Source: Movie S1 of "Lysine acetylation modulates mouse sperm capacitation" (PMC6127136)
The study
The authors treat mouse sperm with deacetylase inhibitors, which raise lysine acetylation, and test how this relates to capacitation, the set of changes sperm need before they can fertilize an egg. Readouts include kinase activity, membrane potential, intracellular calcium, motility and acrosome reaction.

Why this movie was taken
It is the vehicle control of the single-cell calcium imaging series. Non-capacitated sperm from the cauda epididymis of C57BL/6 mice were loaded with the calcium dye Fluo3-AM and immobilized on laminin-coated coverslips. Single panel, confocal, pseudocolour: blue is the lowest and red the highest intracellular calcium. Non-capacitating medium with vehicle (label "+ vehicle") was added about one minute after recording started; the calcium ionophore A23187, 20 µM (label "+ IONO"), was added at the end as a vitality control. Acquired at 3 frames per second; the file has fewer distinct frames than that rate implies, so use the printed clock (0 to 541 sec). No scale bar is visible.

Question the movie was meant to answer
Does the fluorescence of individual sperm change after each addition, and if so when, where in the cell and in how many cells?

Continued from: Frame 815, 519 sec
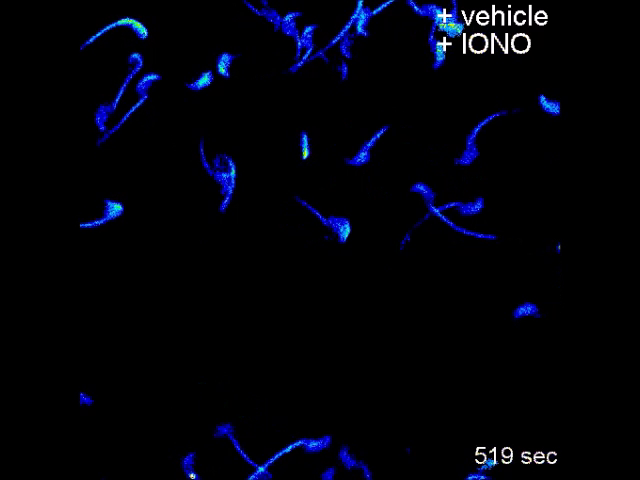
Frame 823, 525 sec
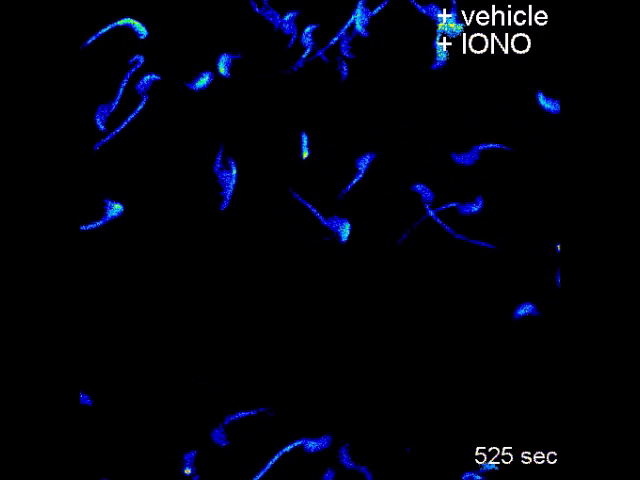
Dynein-driven bending is still vigorous about 66 seconds after the ionophore label appeared, so the moving sperm probably retain ATP and calcium below motility-stopping levels. The central cell's neighbour keeps turning about its tether: its flagellum points upward at 521 sec, toward the crossed pair at 522, up again at 523, then down to the opposite side by 525. The sperm to its right moves differently, lowering its flagellum step by step from a rising arch to nearly horizontal. The lower-edge sperm lifts its flagellum off its neighbour's and swings it through horizontal to slightly upward, continuing round in the same direction as before. The bright crossing disappears once they separate, supporting summed dye over local calcium entry.

A23187 gives a small further Fluo3 gain in the slower cells, including the far-right sperm, the edge-on head and both sperm below the arched cell. The arched sperm, the brighter member of the upper-left pair and the central spindle have levelled, so in them entry and export may have reached a temporary balance, or the dye its limit, though orientation and uneven loading also contribute.

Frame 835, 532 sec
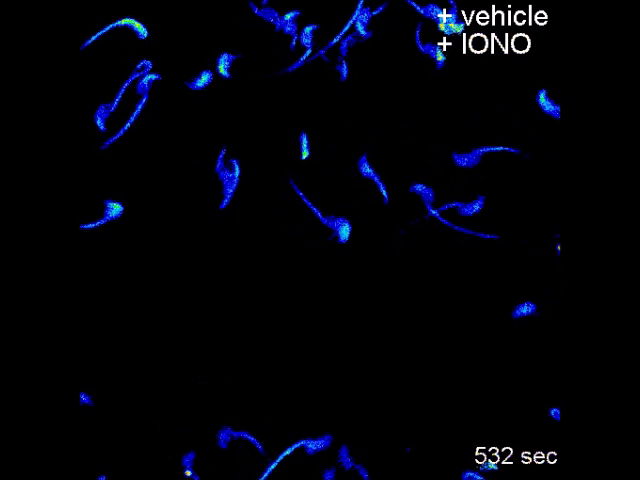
Movement is becoming smaller in several sperm some 73 seconds after the ionophore label appeared. The central cell's neighbour foreshortens its flagellum at 526, extends it again, and crosses to the other side by 528; it then stays within a narrow downward arc to 532. The sperm to its right, which swept through a wide arc earlier, barely changes posture, and the crossed pair and the tethered cell below the central one are also quieter. The lower-edge sperm does not slow: its flagellum is on the far side at 526, downward at 527, and then rises gradually. Left of centre, a flagellum still curls into a tight loop and opens repeatedly.

A23187 meanwhile keeps raising Fluo3 signal slowly in most cells, including the sperm to the right of the neighbour, the far-right sperm and those below the arched cell. Calcium could therefore be starting to restrain dynein-driven bending, as this ionophore does in other work (PMC5024339), although firmer tethering or sparse sampling of a fast beat could also explain it. The bright head patch in the upper-right group lies beneath the label, which brightens what it covers, so it does not report calcium.

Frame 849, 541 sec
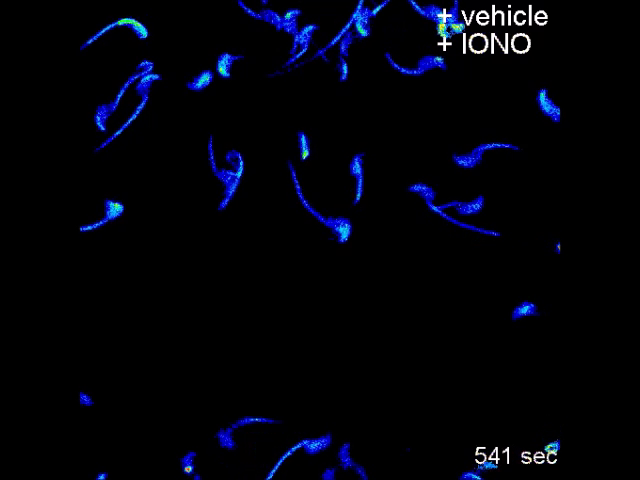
Most sperm near the centre now move less, about 82 seconds after the ionophore label, while one still turns widely. The sperm to the right of the central cell's neighbour is almost still, and the neighbour itself foreshortens, crosses over by 536 and then holds a narrow downward arc. The lower-edge sperm carries its flagellum from up at 535 to down by 536 and back to horizontal by 541. Left of centre, a flagellum re-forms its loop and holds it, while a crossed-pair flagellum passes briefly into the confocal plane at 534. At upper right a sperm turns and extends its flagellum; its brightness under the label cannot be trusted.

The recording ends with Fluo3 signal raised in every attached sperm I could follow and still creeping up in many: the arched sperm is highest, near mid-scale, and most others lie below it. In other work, A23187 raises calcium quickly and abolishes mouse sperm motility (PMC5024339). The waning movement here fits that effect beginning as calcium builds, but tethering could contribute, and the lower-edge sperm shows that not all cells have reached it. The ionophore response confirms that these cells held responsive dye and a calcium gradient, so vehicle's lack of effect excludes a large shared calcium rise, though not small ones.

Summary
These non-capacitated sperm probably keep resting calcium low by matching a small influx through CatSper and other routes with export by pumps and exchangers. From 0 to about 471 sec, before and after vehicle (labelled from 54 sec), attached sperm stayed near the bottom of the Fluo3 scale, and the field's overall signal did not rise with the addition. Passing bright spots mostly followed overlap, tilt or rolling; the strongest, bright crescents at 61 to 91 and 145 to 148 sec, came from loose sperm drifting past. Flow probably dislodged weakly held cells for about half a minute after the addition, while tethered cells kept swinging their flagella in and out of the confocal plane.

A23187, labelled from 459 sec, carries calcium across membranes without channels. After about 13 seconds, widely scattered heads brightened together from 472 to 473 sec and flagella became traceable. The rise was steep until about 488 sec, slowed, and continued to the end. All 21 heads followed ended higher than before ionophore. A few levelled early, others filled late, and only the brightest approached mid-scale. Movement waned in several sperm over the last 20 seconds, but one near the lower edge kept turning, so calcium had probably not stopped every flagellum.

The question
The movie answers most of it. After vehicle, no attached sperm I could follow showed a sustained rise that movement could not explain. One sperm brightened while pivoting before vehicle. In companion recordings, capacitating medium and deacetylase inhibitors raised the field's signal several-fold over minutes after the same kind of addition, so solvent and mixing alone do not do this. After ionophore, every attached sperm I could follow gained signal, from 472 to 478 sec, in heads and flagella together at this time resolution. The arched upper-left sperm, the far-left sperm, the upper-left pair, the central spindle, the far-right sperm and the edge-on head below the spindle were brightest. Size of response and subcellular order are less secure, because cells roll, overlap and leave the plane, a focus change could add to the first step, and the display hides the faintest signal. The label brightens what it covers, so cells beneath it were not counted. Small vehicle effects could be missed.

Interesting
1. Beating outlasts the ionophore by more than a minute, then wanes in some cells. A23187 abolishes mouse sperm motility in other work (PMC5024339). Between 510 and 541 sec, movement fell sharply in the central cell's neighbour and the sperm to its right as signal kept rising, but not in the lower-edge sperm. I am confident of the movement, less of its cause; tethering or slow delivery could contribute. Test: high-speed imaging with ratiometric dye across ionophore doses and mixing speeds, recorded for several minutes.

2. Neighbouring sperm fill at different rates. The brighter cell of the upper-left pair levels by about 488 sec, its partner climbs until about 520, and the two sperm below the arched cell gain late and end lower. Calcium export, membrane loading, dye or orientation could differ. Confidence is moderate that signals differ, low that calcium does. Test: calibrate each cell with saturating calcium, then EGTA; add a viability dye and block plasma-membrane calcium pumps.

3. The lower-edge sperm turns about its anchored head in one direction, sweeping slowly on one side and crossing quickly on the other. An asymmetric beat, as calcium promotes in other work, or simple rolling about a tether could do this. Confidence in the direction is moderate because frames are about a second apart. Test: film tethered sperm at high speed before and after ionophore, and in calcium-free medium.

